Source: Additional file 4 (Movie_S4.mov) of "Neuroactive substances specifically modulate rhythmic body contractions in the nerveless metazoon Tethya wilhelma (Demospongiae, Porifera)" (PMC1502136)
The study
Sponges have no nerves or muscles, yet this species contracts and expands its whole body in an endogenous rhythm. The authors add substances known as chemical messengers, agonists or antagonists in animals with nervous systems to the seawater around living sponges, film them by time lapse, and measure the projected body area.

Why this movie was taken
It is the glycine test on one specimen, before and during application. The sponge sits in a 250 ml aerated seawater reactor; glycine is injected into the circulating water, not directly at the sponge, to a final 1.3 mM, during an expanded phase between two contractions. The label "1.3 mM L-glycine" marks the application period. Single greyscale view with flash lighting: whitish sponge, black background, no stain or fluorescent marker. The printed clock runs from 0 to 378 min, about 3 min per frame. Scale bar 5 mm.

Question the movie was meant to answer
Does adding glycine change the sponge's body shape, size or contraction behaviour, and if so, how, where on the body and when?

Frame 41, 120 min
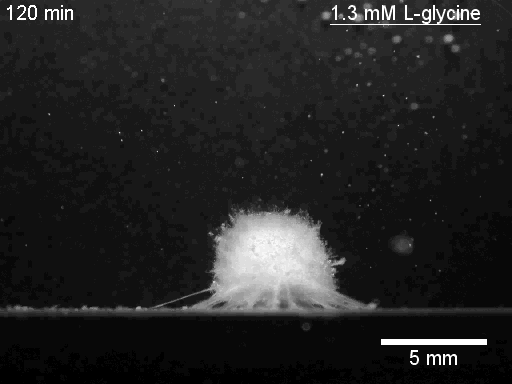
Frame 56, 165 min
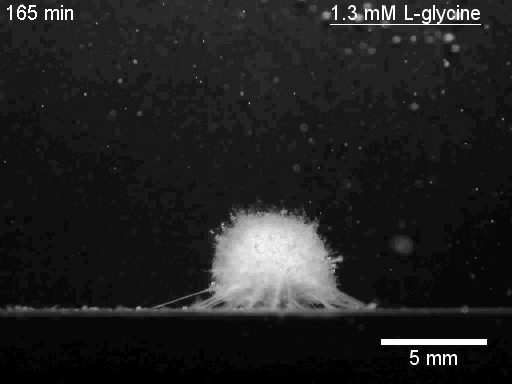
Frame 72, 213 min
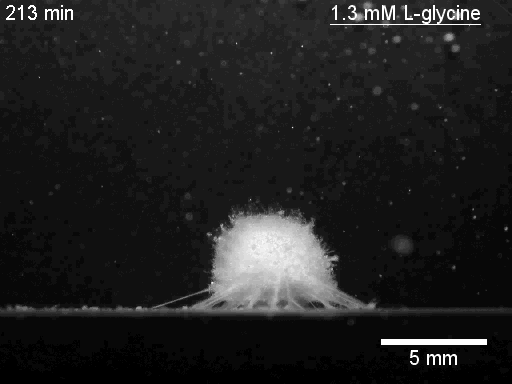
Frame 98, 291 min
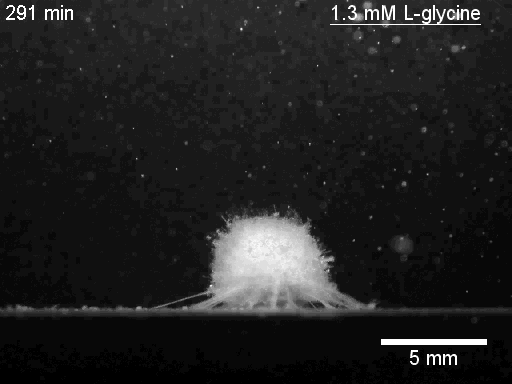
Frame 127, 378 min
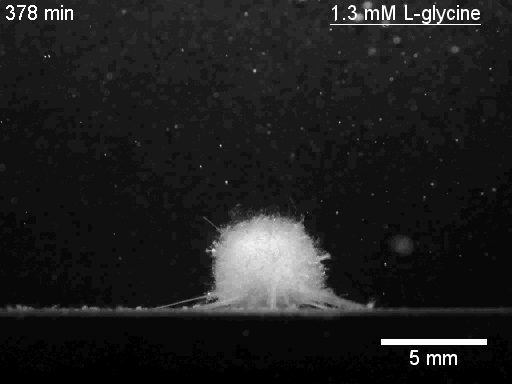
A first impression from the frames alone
Body regions lose synchrony in glycine, with contraction travelling from one upper side to the opposite lower side. Seen: the untreated contraction involves all regions within about 2 min. From about 177 min the shoulder opposite the extension leads, and the lower flank beneath the extension lags by about 4 min, then 6-7 min. At 183, 225, 258 and 300 min the upper body is already narrowed while the basal gaps are wide open. Known: contraction waves occur in this species. Inference: local pinacocytes may still shorten strongly, but the shortening no longer coincides, so the falling whole-body amplitude may partly reflect lost coordination and not weaker contractile cells. Slower spread of a signal, partial refractoriness, or independent local pacemakers could each explain it.

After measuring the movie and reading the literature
In glycine, sponge contractions reach the base last
In one sponge kept in glycine, the base finished closing after the top had begun to sink in all six later contractions, whereas in ten other contractions, eight of them from a movie of apparently the same sponge, the base usually closed first or at about the same time.

The limits come first. This is one sponge seen from one side every 3 minutes, with no glycine washout and no second glycine movie. That the order changed is measured; that glycine caused it, and how, is untested.

The sponge normally shrinks and re-expands about every 100 minutes. In glycine the cycle shortens and whole-body change falls from about 33% to 12%, as the paper plots. The question was whether body parts fall out of step.

They do, in an ordered way. In the untreated and the first induced contraction, the gaps under the sponge close about 2 minutes before the apex falls. In all six later contractions they close after it, by about 5 minutes in four and 8 and 11 in the last two. A second method, timing the troughs, gives the same sign in six of six but smaller delays at first, 1.6 to 2.6 minutes, then 8 to 10. Frames show an upper body already narrowed over wide open gaps. Five of these six also begin at the shoulder opposite the extension and end on the flank below it; the contraction at 141 minutes does not. In three, the low flank on the starting side is late too, so 'shoulder first, lower body late' describes it better than a plain left-to-right wave.

The cAMP movie seems to show the same sponge earlier. Its eight contractions average between -2.4 and +2.1 minutes. Two, during and just after cAMP, are positive, and some variants of one overlap the lowest glycine value. In caffeine the sectors lose step without fixed direction.

The reader inferred that cells may contract as strongly and only lose synchrony. The outline mostly contradicts this: local excursions fall by about 60%, and imperfect timing explains less than a tenth of the loss. Two measurements point the other way, the preserved gap excursion and the upper-body optical flow, but the first may be passive and the second validated poorly.

The paper describes base-to-apex waves for other conditions and says later glycine contractions look very similar to endogenous ones except in size. It plots area only. The nearest other result opened, in Ephydatia, shows that stimulus type changes simultaneous into travelling contraction. Two earlier Tethya papers could not be read.

A moved start site, slower spread, a base that recovers slowly in short cycles, or passive stretching of the base would look alike. Filming glycine and washout from two sides every 30 seconds, with matched untreated time, would separate them.

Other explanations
(a) Short cycle: glycine contractions come every 38-54 min against about 100 untreated, and a slow-recovering base would lag. Against: gaps are fully open beforehand. No control has so short a cycle (the shortest, 69-72 min in cAMP, gives a base-first contraction at 471). Not excluded, 0.35, overlaps the main reading.
(b) Passive mechanics: the shrinking upper body lifts and widens the gaps, delaying apparent closure. For: gaps widen as the apex shrinks. Against: does not explain the side-to-side order. Untested, 0.35 as contributor.
(c) Small contractions inflate timing error. Against: sign same in all variants and both methods; S7 contraction 471 (apex fall 11 px) is base-first. For: S7 564 (7 px) is the one comparison whose variants overlap. 0.1.
(d) Independent local pacemakers. Against: order repeats with one direction, unlike caffeine. 0.1.
(e) Drift, handling or after-effect of the earlier cAMP. For: one specimen, no washout. Against: the last S7 and first S4 contractions are base-first (-2.3, -2.5; -3.1, -3.1 by trough). 0.25.
(f) Camera shift or tilt. Against: floor and spot fixed. 0.02.

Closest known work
Nearest: PMC1502136 (opened, the source): base-to-apex endogenous waves, caffeine-induced local disorder, glycine speeding and attenuation. Left as new: the base-last order in later glycine contractions, with delay per cycle.
PMC11883242 (opened at passages): Ephydatia contractions travel as a wave after shaking but are simultaneous after glutamate; they travel again after apyrase. Same: chemical treatment alters spread. Different: species, drug, canals, no base-last order.
PMC10133484 (abstract only): glycine among placozoan coordinators, not contraction waves.
Nickel 2004 and Ellwanger 2007 on Tethya contraction are cited but were not read, so prior description there is not excluded.

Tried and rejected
Optical flow for local strain: r 0.49 with area change, slope 0.56, underestimates the largest contraction; not used, although its upper-body values do not fall as the outline does. Width 15 px below the apex: too noisy late. S7 side-to-side lag near 330 min: camera shifts about 12 px at 336 min. Cross-correlation at 347 min hit the search limit. S1 radial tracking: most sectors gave no value. Some S3 sector values above 30 px are probably contaminated by floor or camera shift. Attenuation caused mainly by lost synchrony: rejected by the 0.91-0.97 ratio.

